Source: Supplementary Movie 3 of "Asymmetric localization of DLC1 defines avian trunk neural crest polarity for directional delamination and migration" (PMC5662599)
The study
The authors use a FRET biosensor in chick embryos and in cultured neural tube explants to ask how trunk neural crest cells acquire a front and a back as they leave the neural tube and migrate, and what the small GTPase RHOA and its regulators do in this.

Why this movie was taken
It follows one neural crest cell from a chick neural tube explant on fibronectin, exposed to beads soaked in the chemoattractant SDF-1. No gene is manipulated; the cell carries a single-chain RHOA biosensor. Each frame is a processed confocal ratio image (FRET over CFP emission) in pseudocolour, reporting local RHOA activity; warmer colours should mean higher activity, though no colour scale is visible in the frames supplied. Single panel; the bead is not marked. Frames are 38 s apart, covering about 62 min; no clock is printed. Some frames carry text labels, and the file seems to repeat images. Scale bar 50 µm (from the matching figure).

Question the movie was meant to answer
How do the distribution of RHOA activity and the shape of the cell relate over time in the presence of SDF-1?

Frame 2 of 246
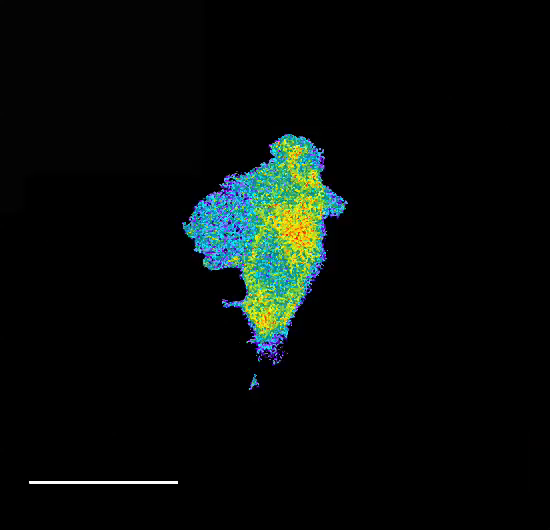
This is a single trunk neural crest cell that has left the neural tube explant and adheres to fibronectin. RHOA switches between a GDP-bound off state and a GTP-bound on state, set by GEFs and GAPs. In many migrating cells, active RHOA works through ROCK and formins to drive actomyosin contraction and rear retraction, while Rac-driven actin polymerisation extends the lamella. Trunk crest cells can sense SDF-1 through CXCR4, so the experiment asks whether RHOA activity and cell shape become organised together along one axis in its presence.

At the start the cell is about 75 µm long and already asymmetric, but without a single clear axis. It spreads a broad lamella from one flank, where the biosensor reports low RHOA activity. That suits a protruding region but is not a rule: in fibroblasts, RHOA at a protruding edge can be high or low depending on the stimulus [PMC4766498]. Activity is highest in the cell body, toward the flank opposite the lamella, with a second high patch near the tapered end and a weaker one in the blunt end. The tapered end may be a tail: a small isolated fragment beyond it is probably part of a thin process whose link is too dim to register. Ratios along thin margins are noisy, so their low values are less certain. One still frame cannot show which way the cell is moving, and the bead is unmarked.

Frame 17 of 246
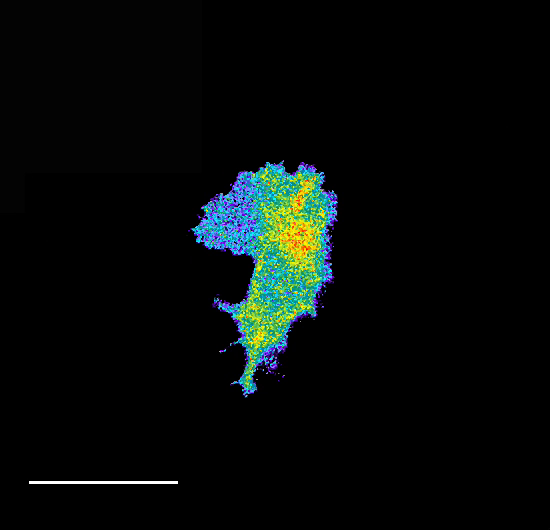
The cell is rearranging its edges without yet committing to a front. The blunt end retracts about 9 µm in about 9.5 minutes, fastest in the first four, and breaks into small lobes. RHOA activity there starts as a patch near the edge that fades while the edge is retreating fastest. It rises again only after the edge has nearly stalled, as a streak pointing back toward the persistent maximum in the cell body. The first withdrawal therefore does not follow a local rise in RHOA activity. Contraction driven from the cell-body maximum, loss of adhesion, or weaker actin polymerisation could each pull or let it in.

The lamella stays low in RHOA activity yet shrinks and becomes pointed, so low activity alone does not mean a region is advancing; weaker actin polymerisation or adhesion may explain it. The opposite flank spreads a few micrometres behind a low-activity rim.

At the tapered end, the fragment proves continuous with the cell: a thin process links them, and its tip swells then shrinks. The high patch near that end fades to moderate activity. Movement toward SDF-1 cannot yet be judged.

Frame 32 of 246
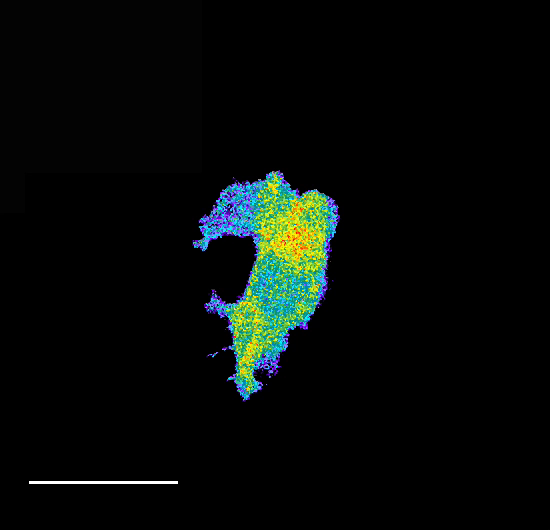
The cell keeps drawing in its blunt end, and RHOA activity there gathers into one broad domain. Over about 9.5 minutes, the corner away from the lamella pulls back another 8–9 µm, faster at first, and rounds up, while the middle lobe retreats only about 3 µm, leaving a notch. The streak and the cell-body maximum merge as the edge draws in. Contraction through ROCK and myosin is a likely contributor, but activity near this edge is now somewhat higher than during the faster first withdrawal, so its level alone does not set the speed of retreat.

The lamella briefly rounds out, then loses its margin on the concave side while its tip stays put as a narrow spur. Probably an adhesion holds the tip while the sheet around it withdraws. Its RHOA activity stays low throughout.

At the tapered end, high activity returns as a streak toward the tip, yet the thin process widens without shortening. Similar activity thus accompanies different edge behaviour, perhaps because adhesion differs. With two active zones separated by a lower mid-body, the cell has no single RHOA-defined rear yet.

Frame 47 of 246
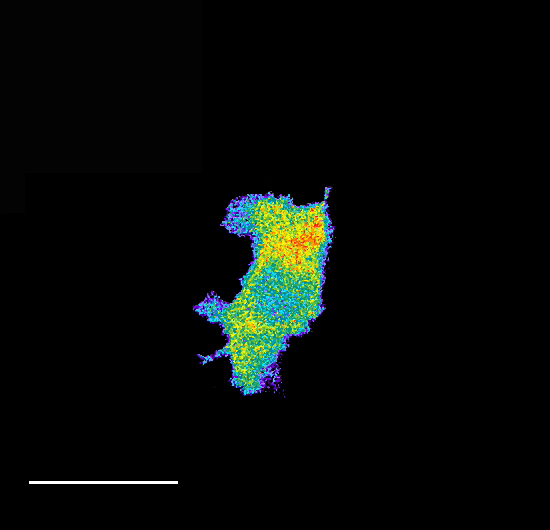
The cell is beginning to break its symmetry, with the blunt end now behaving more like a rear. Over about 9.5 minutes its RHOA-active domain spreads to cover most of that end. Peak activity extends into the corner away from the lamella, while the streak in the tapered end fades to moderate. The blunt edge draws in by about 4–7 µm, and a thin process left at the corner reaches near the old margin. It is probably a retraction fibre, though a new filopodium is possible.

The lamella loses its spur first, then rounds up and withdraws 7–9 µm, still low in RHOA activity apart from its base. Release of the tip adhesion and pull from the active domain next door could explain this.

Near the tapered end, a small low-activity lobe extends about 4 µm and a filopodium-like process regrows, while the concave flank fills slightly. The tip itself does not advance, so a new front is not established. My early suggestion that the tapered end was the tail now looks less likely.

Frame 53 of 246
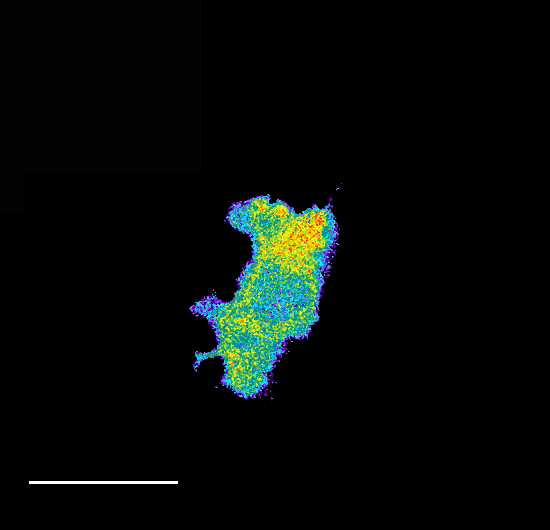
The cell keeps its RHOA-rich blunt end as a candidate rear, but narrows the most active part of it. Over nearly 4 minutes, RHOA activity falls slightly beside the lamella base, leaving small high patches at the edge, and stays highest near the opposite corner. The blunt edge draws in only 1–2 µm and the lamella shrinks by about as much. This is somewhat slower than before, although local activity remains high, so contraction may now be resisted by adhesion.

Next to that active corner, the outer flank gains a low-activity rim about 2 µm wide, probably a weak local protrusion, so this end is not simply retracting. The corner process comes and goes near the detection limit and changes direction, so whether it is a retraction fibre remains open.

The tapered end fills out by about 2 µm on its concave flank, covering the base of the filopodium-like process, while the thin sheet beside the tip largely disappears. Its tip barely advances, and RHOA activity there stays moderate and patchy: spreading has begun, but no dominant front has formed.

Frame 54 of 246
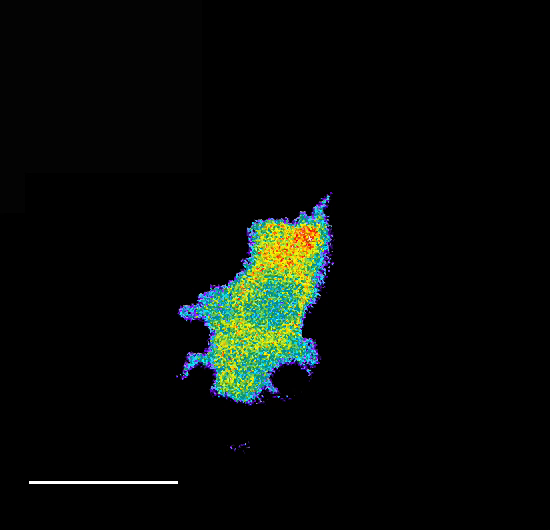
The cell now looks more polarised, with its RHOA-rich blunt end clearly withdrawn. The old lamella is gone, absorbed or retracted, and the edge beside it sits about 8 µm further back. RHOA activity is higher across this end, peaking near the opposite corner. However, the ratio has also stepped up through the mid-body and toward the tapered end, so part of the rise may not be specific to the rear. The pattern fits ROCK–myosin contraction pulling in the rear, but the order is unseen. So large a change after such slow movement suggests that the movie skips time or changes focus here, so I would not infer a rate.

The corner process is now thicker at its base and spans space the body has vacated, favouring a retraction fibre.

Towards the tapered end, the concave-flank lobe broadens and extends about 4 µm, and a new lobe with low RHOA activity forms on the outer flank. The tip gains only 1–2 µm. Faint arcs and an isolated fragment beyond it may mark membrane too thin to register. Protrusion is therefore biased away from the RHOA-rich end, but it is still divided among several lobes, and its relation to SDF-1 is unknown.

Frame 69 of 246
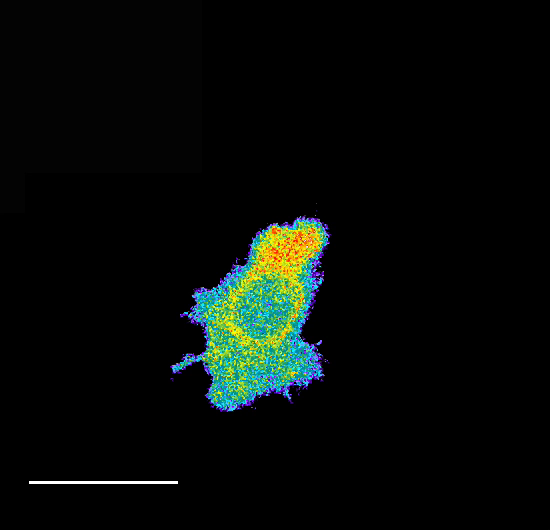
The cell is consolidating a front–rear axis: protrusion is joining into one broader edge opposite the RHOA-rich end. Over about 9.5 minutes a thin sheet fills the gap between the tip and the outer-flank lobe steadily, closing the last hole in the later half, and the tip gains 2–3 µm. RHOA activity is low in the new sheet and falls slightly across this end, which would fit actin polymerisation, probably Rac-driven, outweighing contraction. The concave-flank lobe narrows, so that side is losing ground, although the thin process below it lengthens by about 3 µm.

At the other end, high RHOA activity fills a narrowing, rounded knob. The corner beside the old lamella withdraws about 3–4 µm, while the active corner barely moves. Its process shrinks to fragments and mostly disappears, as a retraction fibre would. The rear is thus squeezing inward more than advancing, probably held by adhesions.

A low-activity oval, now outlined by a moderately active rim, is probably the nucleus. It seems to shift a few micrometres toward the new front.

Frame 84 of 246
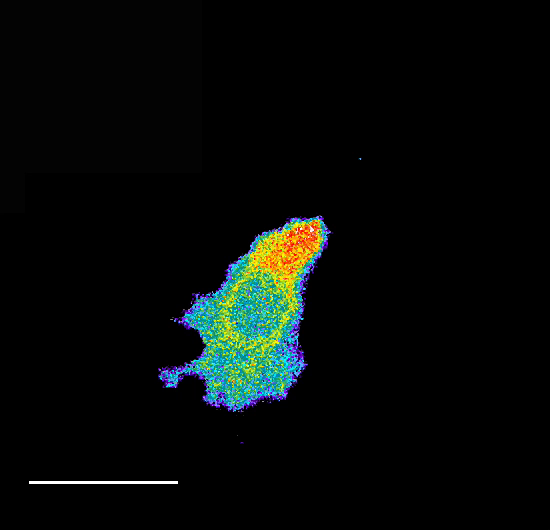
The cell is sharpening its rear into a tapered tail, while its front shifts sideways instead of advancing. Over about the first 3 minutes, the highest RHOA activity moves roughly 3 µm into the previously active corner; it then dips slightly and strengthens again by the end. The knob narrows as the corner beside the old lamella and the outer flank draw in, but the active corner stays put. Contraction, probably through ROCK and myosin, may be squeezing or stretching a rear still held by adhesions.

The outer-flank lobe sends out brief spikes and holds its ground for most of the interval, then snaps back about 7 µm within roughly 2 minutes near the end, although its RHOA activity is low. So abrupt a withdrawal suggests that adhesions let go. The concave-flank lobe regains about 2–3 µm and the process below it lengthens and swells at its tip. The putative nucleus shifts about 2 µm toward that flank. My earlier reading of one consolidating front was premature: the main tip barely moves, and low RHOA activity, now wider across this end, permits protrusion without dictating its direction.

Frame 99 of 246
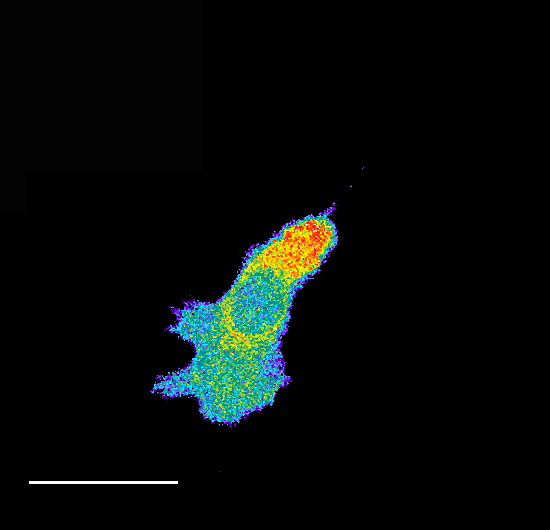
The cell is stretching along its RHOA-defined axis, from about 71 to 76 µm, by narrowing its middle and advancing its front while the rear stays out. Its main tip gains about 5 µm, mostly in the middle to later part of this interval of about 9.5 minutes, while RHOA activity there remains low. The concave-flank lobe broadens, and the process below it thickens at its base, so spreading there is now more than a single spike. The outer-flank lobe withdraws another 5 µm, unevenly.

The tail keeps high RHOA activity, yet rounds up and bulges 2–4 µm outward. Contraction, probably through ROCK and myosin, may be squeezing cytoplasm toward both ends without releasing the rear adhesions. High RHOA activity therefore marks a candidate rear, not retraction at that moment.

The rear process reappears, with fragments in line beyond it. Because the rear has not pulled back here, it may be an old tether refilling or a new filopodium. The putative nucleus narrows with the cell's waist but does not move clearly forward.

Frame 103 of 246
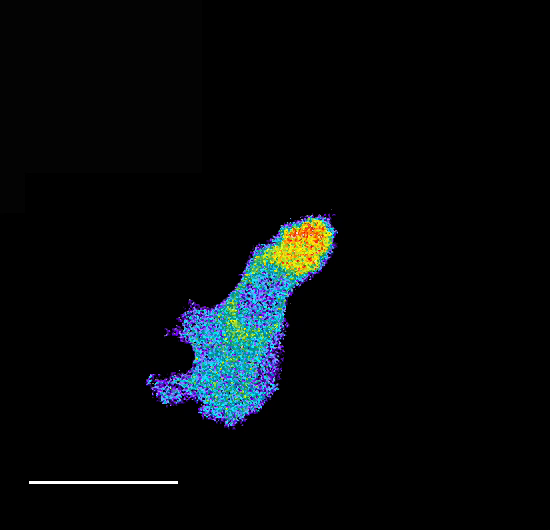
The biosensor reports a quick fall in RHOA activity through the whole cell, while its outline changes little. Over about two and a half minutes the ratio drops first in the protruding end, then about 40 s later in the mid-body, the putative nucleus and the tail knob as well. The fall is similar everywhere, about 0.1–0.15 ratio units, so the contrast between rear and front is preserved more than sharpened. The high-activity domain seems to shrink into the knob mainly because the whole scale has dropped; relative to the rest of the cell it contracts only slightly, withdrawing a little from the neck. A wave of GAP activity or loss of GEF input starting at the front is possible. However, a near-equal drop that includes the putative nucleus, with thin margins also becoming fainter, could equally be signal loss or a change of focus, so I would not read it as new polarisation.

The neck narrows by 1–2 µm, but the knob and main tip stay within about 1 µm of their positions. The low-activity front gains no clear ground: the process on its concave side swells and bends near its tip, while the outer-flank spike is absorbed. The rear process persists briefly, then almost disappears, without settling whether it was a tether or a filopodium.

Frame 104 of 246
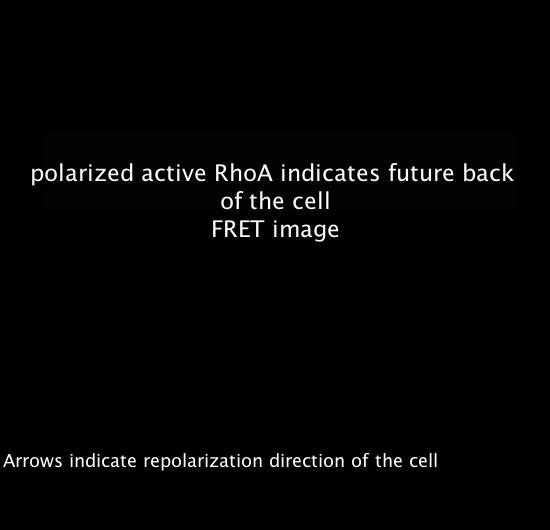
The cell is not shown here: a text card replaces it, so this frame says nothing new about RHOA or shape, and the missing signal is not a biological loss. The card gives the authors' reading, that polarised active RHOA marks the future back of the cell, and announces arrows for the direction of repolarisation.

What we have seen partly supports that. The cell began with a low-activity lamella on one flank, then lost it as RHOA activity gathered in the blunt end, which narrowed into a tail while protrusion became biased toward the opposite end. But RHOA activity at that end did not track how fast it withdrew: the edge retreated fastest at the start, when activity there was lowest, and nearly stopped as activity reached its highest. RHOA therefore marks which end becomes the rear, and may shape or hold it, but as a trigger of retraction it is not shown. The stronger test is whether a new active domain appears before that edge retracts. The card does not show that SDF-1 sets the axis. If earlier images now repeat, they will not be independent evidence.

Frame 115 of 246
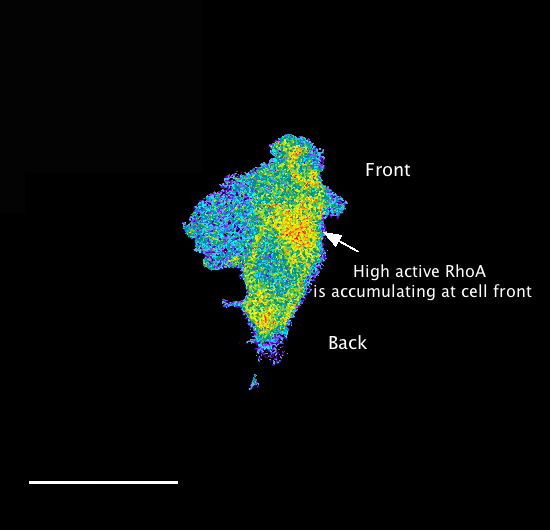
The cell seems to be back at its opening state, which is a replay rather than a biological recovery: the broad low-activity lamella, the RHOA maximum in the cell body and the detached fragment beyond the tapered end all match the start. It is not independent evidence.

What is new is the authors' reading. They call the blunt end the front, the tapered end the back, and say active RHOA is accumulating at the front. On that view the cell reverses polarity: RHOA builds up in the existing front and turns it into a rear. My later doubt about the tapered end being the tail was therefore too simple, because it could have been the tail first and the front afterwards.

Two cautions remain. The marked maximum lies about 30 µm from the blunt tip, inside the body, and a second high patch occupies the labelled back, so activity is not yet polarised to one end. In the first pass, the blunt end also retracted while activity there was still gathering.

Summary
One trunk neural crest cell reverses its polarity. RHOA, switched by GEFs and GAPs, probably drives contraction through ROCK and myosin, while protrusion favours regions where RHOA is less active. Each cell image is one 38 s acquisition, so the first pass (frames 2–103) covers about 64 min, close to the stated 62. A jump between frames 53 and 54 may hide extra time.

At the start (frame 2), the cell has a broad low-RHOA lamella and active patches in its body and near its tapered end. By about 28 min (frame 47), activity fills most of the blunt end, which has retracted about 20 µm, and the lamella has shrunk. By about 42 min (frame 69), the lamella is gone, the blunt end is a narrowing knob, and the opposite end is spreading. By about 61 min (frame 99), the cell has a RHOA-rich tail and a broad multilobed front. The body has filled in about 20 µm on that side, but the new margin lies only about 10 µm beyond the thin process that was already there. In the last minutes (frames 101–103) the ratio drops by a similar amount across the whole cell, which may be signal loss. A text card (frame 104) and annotated replay (frames 115–246) follow, adding no independent data; the last image labels the RHOA-rich end the back.

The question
Partly. The cell ends with high RHOA activity in a narrow rear and low activity in a multilobed front (frame 99). The authors' labels make the blunt end the original front (frame 115), so RHOA gathers in a front that becomes the rear. But activity does not track edge speed. The blunt edge withdrew at about 1.5 µm/min in the first 4 min, when activity beside it was near its lowest, and almost stopped as activity there rose to its peak (frames 69–99). The lamella also withdrew despite low activity. RHOA therefore matches the axis, not moment-to-moment edge movement, and one unperturbed cell cannot show causation. The authors' caption attributes the switch to SDF-1, but the bead is unmarked and there is no control. Another of the paper's movies, whose labels do not mention SDF-1, also shows a migrating crest cell with high activity toward its rear. Rear-biased RHOA may thus be general to migrating crest cells, and SDF-1's role in choosing the end is unanswered here.

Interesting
First, activity climbs as retraction slows, and the most active knob narrows and bulges instead of retracting (frames 69–99). Adhesions may hold it while contraction stretches the cell, or RHOA may build in response to tension. I am confident of the behaviour, less so of the cause. Imaging paxillin and myosin with traction forces, then inhibiting ROCK or lowering fibronectin density, would test this.

Second, two active patches (frame 2) give way to one dominant domain (frames 47–99). Competition for a limited activator, or mutual inhibition with Rac, could select one rear. The transition is clear; the mechanism is a guess. Optogenetic RHOA activation at the weaker end should test whether the rear can be switched.

Third, a low-ratio oval, probably the nucleus, lies just ahead of the active domain and moves about 15 µm toward the new front, mostly in the first 45 min, as the blunt end draws in. Rear contraction may push it, or cytoplasm flowing forward may carry it. A moderately active rim around it, clearest after the jump at frame 54, may reflect sensor distribution or focus. I am moderately sure it is the nucleus and unsure about the rim. A nuclear dye and an unresponsive biosensor would distinguish these, and local myosin inhibition would test pushing.

